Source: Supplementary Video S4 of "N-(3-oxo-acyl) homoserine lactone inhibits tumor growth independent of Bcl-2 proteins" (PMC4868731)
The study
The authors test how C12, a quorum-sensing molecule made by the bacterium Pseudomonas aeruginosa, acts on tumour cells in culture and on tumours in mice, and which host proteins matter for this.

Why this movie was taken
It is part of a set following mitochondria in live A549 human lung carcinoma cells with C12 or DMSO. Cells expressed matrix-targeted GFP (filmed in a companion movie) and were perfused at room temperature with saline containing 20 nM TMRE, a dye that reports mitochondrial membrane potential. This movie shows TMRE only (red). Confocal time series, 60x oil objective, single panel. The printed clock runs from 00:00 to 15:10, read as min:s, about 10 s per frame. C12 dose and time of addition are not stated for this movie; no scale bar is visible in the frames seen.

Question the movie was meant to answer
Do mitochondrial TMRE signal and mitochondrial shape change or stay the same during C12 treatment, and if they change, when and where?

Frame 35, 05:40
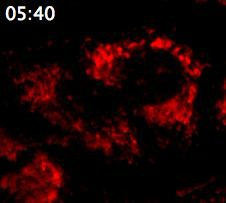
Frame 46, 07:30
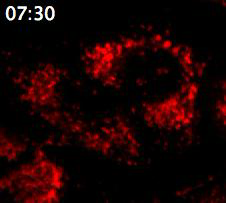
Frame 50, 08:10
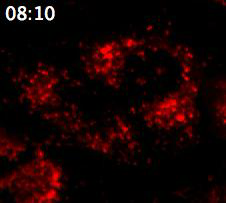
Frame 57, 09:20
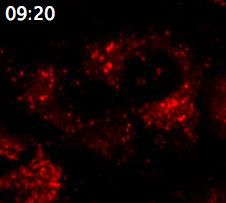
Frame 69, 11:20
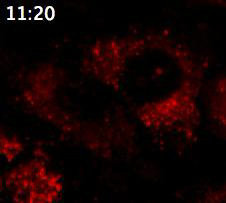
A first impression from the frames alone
Depolarization moves along the nuclear rim body by body, with each mitochondrion switching abruptly. Seen: the elongated group in the chain is bright at 07:20 and reduced to one bright body plus a fainter neighbour at 07:30. Neighbouring bodies then drop out within a few frames, and the flank is bright at 08:10 but hazy by 08:40. Bright and lost bodies sit side by side. Per the notes, matrix GFP stays in place. Inference: neighbouring organelles are electrically separate and fail nearly all-or-none, and the ordered sequence could be a wave passed on by calcium, ROS or released contents rather than independent failures. A uniform, weak protonophore action would be expected to dim all bodies together, so the pattern favours threshold events such as permeability-pore opening.

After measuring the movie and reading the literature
Mitochondria lose dye at different moments
In one filmed field of lung cancer cells given a bacterial signalling molecule, about half of the mitochondria that could be followed (48 of 90) lost most of a voltage-sensing dye in a clear step, at different moments, and along the nucleus the losses showed no order from neighbour to neighbour.

What is missing comes first. There is one C12 TMRE movie, and no inhibitor, low-light or graded-uncoupler film, so neither repetition nor mechanism could be tested. The test that could be run, whether the loss moves along the nuclear rim, came out against that claim.

The GFP movie s004 is the simultaneous companion of this TMRE movie. It identifies the file as the C12 recording and marks each mitochondrion independently of voltage. Of 90 bodies tracked on GFP, 48 lose TMRE in a clean step; 42 do not. Averaged on the step, TMRE goes from 0.93 to 0.36 in one frame and stays low. That sharpness is flattered by selection and alignment: sigmoid fits give a median 10-90% time of 2.4 frames, and a quarter take about a minute or more. 'Abrupt' therefore holds for many bodies and not for all.

The steps are staggered: 17 of 22 close pairs (77%) differ by two frames or more. Among ten rim bodies, order along the arc is absent (p=0.32) and adjacent bodies are no closer in time than shuffled ones (p=0.80). A slow single sweep would have been detected; a fast or multi-origin one might not. A weak short-range similarity remains over the whole field (p=0.08).

GFP mostly stays (median 0.94), though three of ten rim bodies lose 23-35% of it. GFP loss is not locked to the TMRE steps.

In DMSO the GFP-seeded detector finds 3 of 53 such falls against 43 of 57 with C12. With TMRE seeding the contrast is only 3 of 77 against 11 of 70, probably because that tracker leaves a dark body. Outer DMSO cells also lose a quarter to a third of TMRE near frame 52, probably by a focus shift.

Light or GFP may contribute: a GFP-negative cell in the C12 field holds TMRE longer, and brighter-GFP bodies retain less in three of four sets. Against this, regions do not lose TMRE in order of GFP, and the bright DMSO cell survives filming.

The inference, about 55%, is that individual mitochondria cross their own thresholds. Pore opening is untested. The paper plots only the cell average (Fig S5A). Sudden single-site loss is known (PMC4244163), as is C12 lowering membrane potential (PMC7261938). What is left as new is the staggered timing in this one field.

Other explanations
1) Wave passed between neighbours: about 10%. For: p=0.08 at 4-10 px over all bodies, partly blur and double counting. Against: no arc order, adjacent rim bodies no closer in time than shuffled.
2) A shared diffusing signal or cell-wide uncoupling, each body with its own threshold: about 15%; gives the same staggered steps and no test here separates it.
3) Illumination or GFP sensitising mitochondria: about 40% as a contributor, about 5% alone. For: GFP and TMRE alternately excited; the GFP-negative lower-left cell keeps 0.95 of TMRE at frame 55 and 0.89 at 70; TMRE retention is lower in brighter-GFP bodies in C12 (rho -0.30, p=0.02, GFP-seeded; -0.60, p=4e-8, TMRE-seeded) and also in DMSO GFP-seeded bodies (-0.40, p=0.003); brighter rim bodies fall earlier (rho -0.60, p=0.04, n=12; -0.61, p=0.06, n=10). Against: DMSO TMRE-seeded rho +0.10, p=0.39; fall time vs GFP over 48 bodies rho -0.13, p=0.39; the GFP-bright DMSO cell keeps TMRE contrast 0.93; rim and flank have similar GFP (21.7, 19.0) but unlike loss, and the GFP-richest left group (62.3) falls later than the rim. The p values are uncorrected.
4) Gradual parallel dimming: about 10%. Against: staggered steps in 48 bodies. The sigmoid-vs-line comparison (r2 0.92 vs 0.65) is weak: more parameters and preselected bodies.
5) Focus or movement: about 3% for the rim. Against: GFP bodies remain in frames 42-57. For: the general GFP fall, and 3 of 10 rim bodies losing 23-35%.
6) Clipping: 0.08-0.17% of pixels are at 250 or above in frames 40-50, but the brightest rim bodies are close to that ceiling, so an earlier slow decline could be hidden in them.

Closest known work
Nearest opened: PMC4244163: sudden single-site TMRM loss in illuminated myotubes, attributed to pore opening. Same: local sudden loss with a related dye. Differs: reversible flicker, light-induced, myotubes. PMC9146742 (opened): stochastic model of transient and permanent pore opening in cardiomyocytes; same: stochastic openings lower average dye; differs: simulation, photon stress. PMC7261938 (opened): the same molecule lowers JC-1 potential and fragments mitochondria; differs: population imaging, no organelle timing. PMC3950152 (opened): all-or-nothing per hepatocyte, not per organelle. PMC3150422 (opened): ROS spread model. PMC4868731 (source, opened): this movie, cell average only. Abstracts only: PMC2813265, PMC7519669 (ROS-linked spread), PMC6695387, PMC5404225. Left as new: only that C12-associated TMRE loss in this one field is staggered body by body without rim order.

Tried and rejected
Ordered rim sweep: not found. Spatial gradient and regional order: not significant. GFP dimming locked to each TMRE step: not found. Reversible flicker before loss: 11 of 2196 body-frames, rare. GFP brightness as predictor of fall time: rim only, null over all bodies; as predictor of retention: significant in three of four sets, so kept as a rival. TMRE-seeded detection: 11 of 70 in C12 vs 3 of 77 in DMSO, a much weaker contrast than GFP seeding. Unfiltered DMSO TMRE-seeded list: 18 of 77 bodies fall >50%, 13 of them with GFP falling 30% or more as well, many near frame 52; a focus shift is likely, but GFP in the outer DMSO cells is too dim to prove it. DMSO lower-left and upper-right TMRE means drop to 0.67 and 0.74 at frame 55.

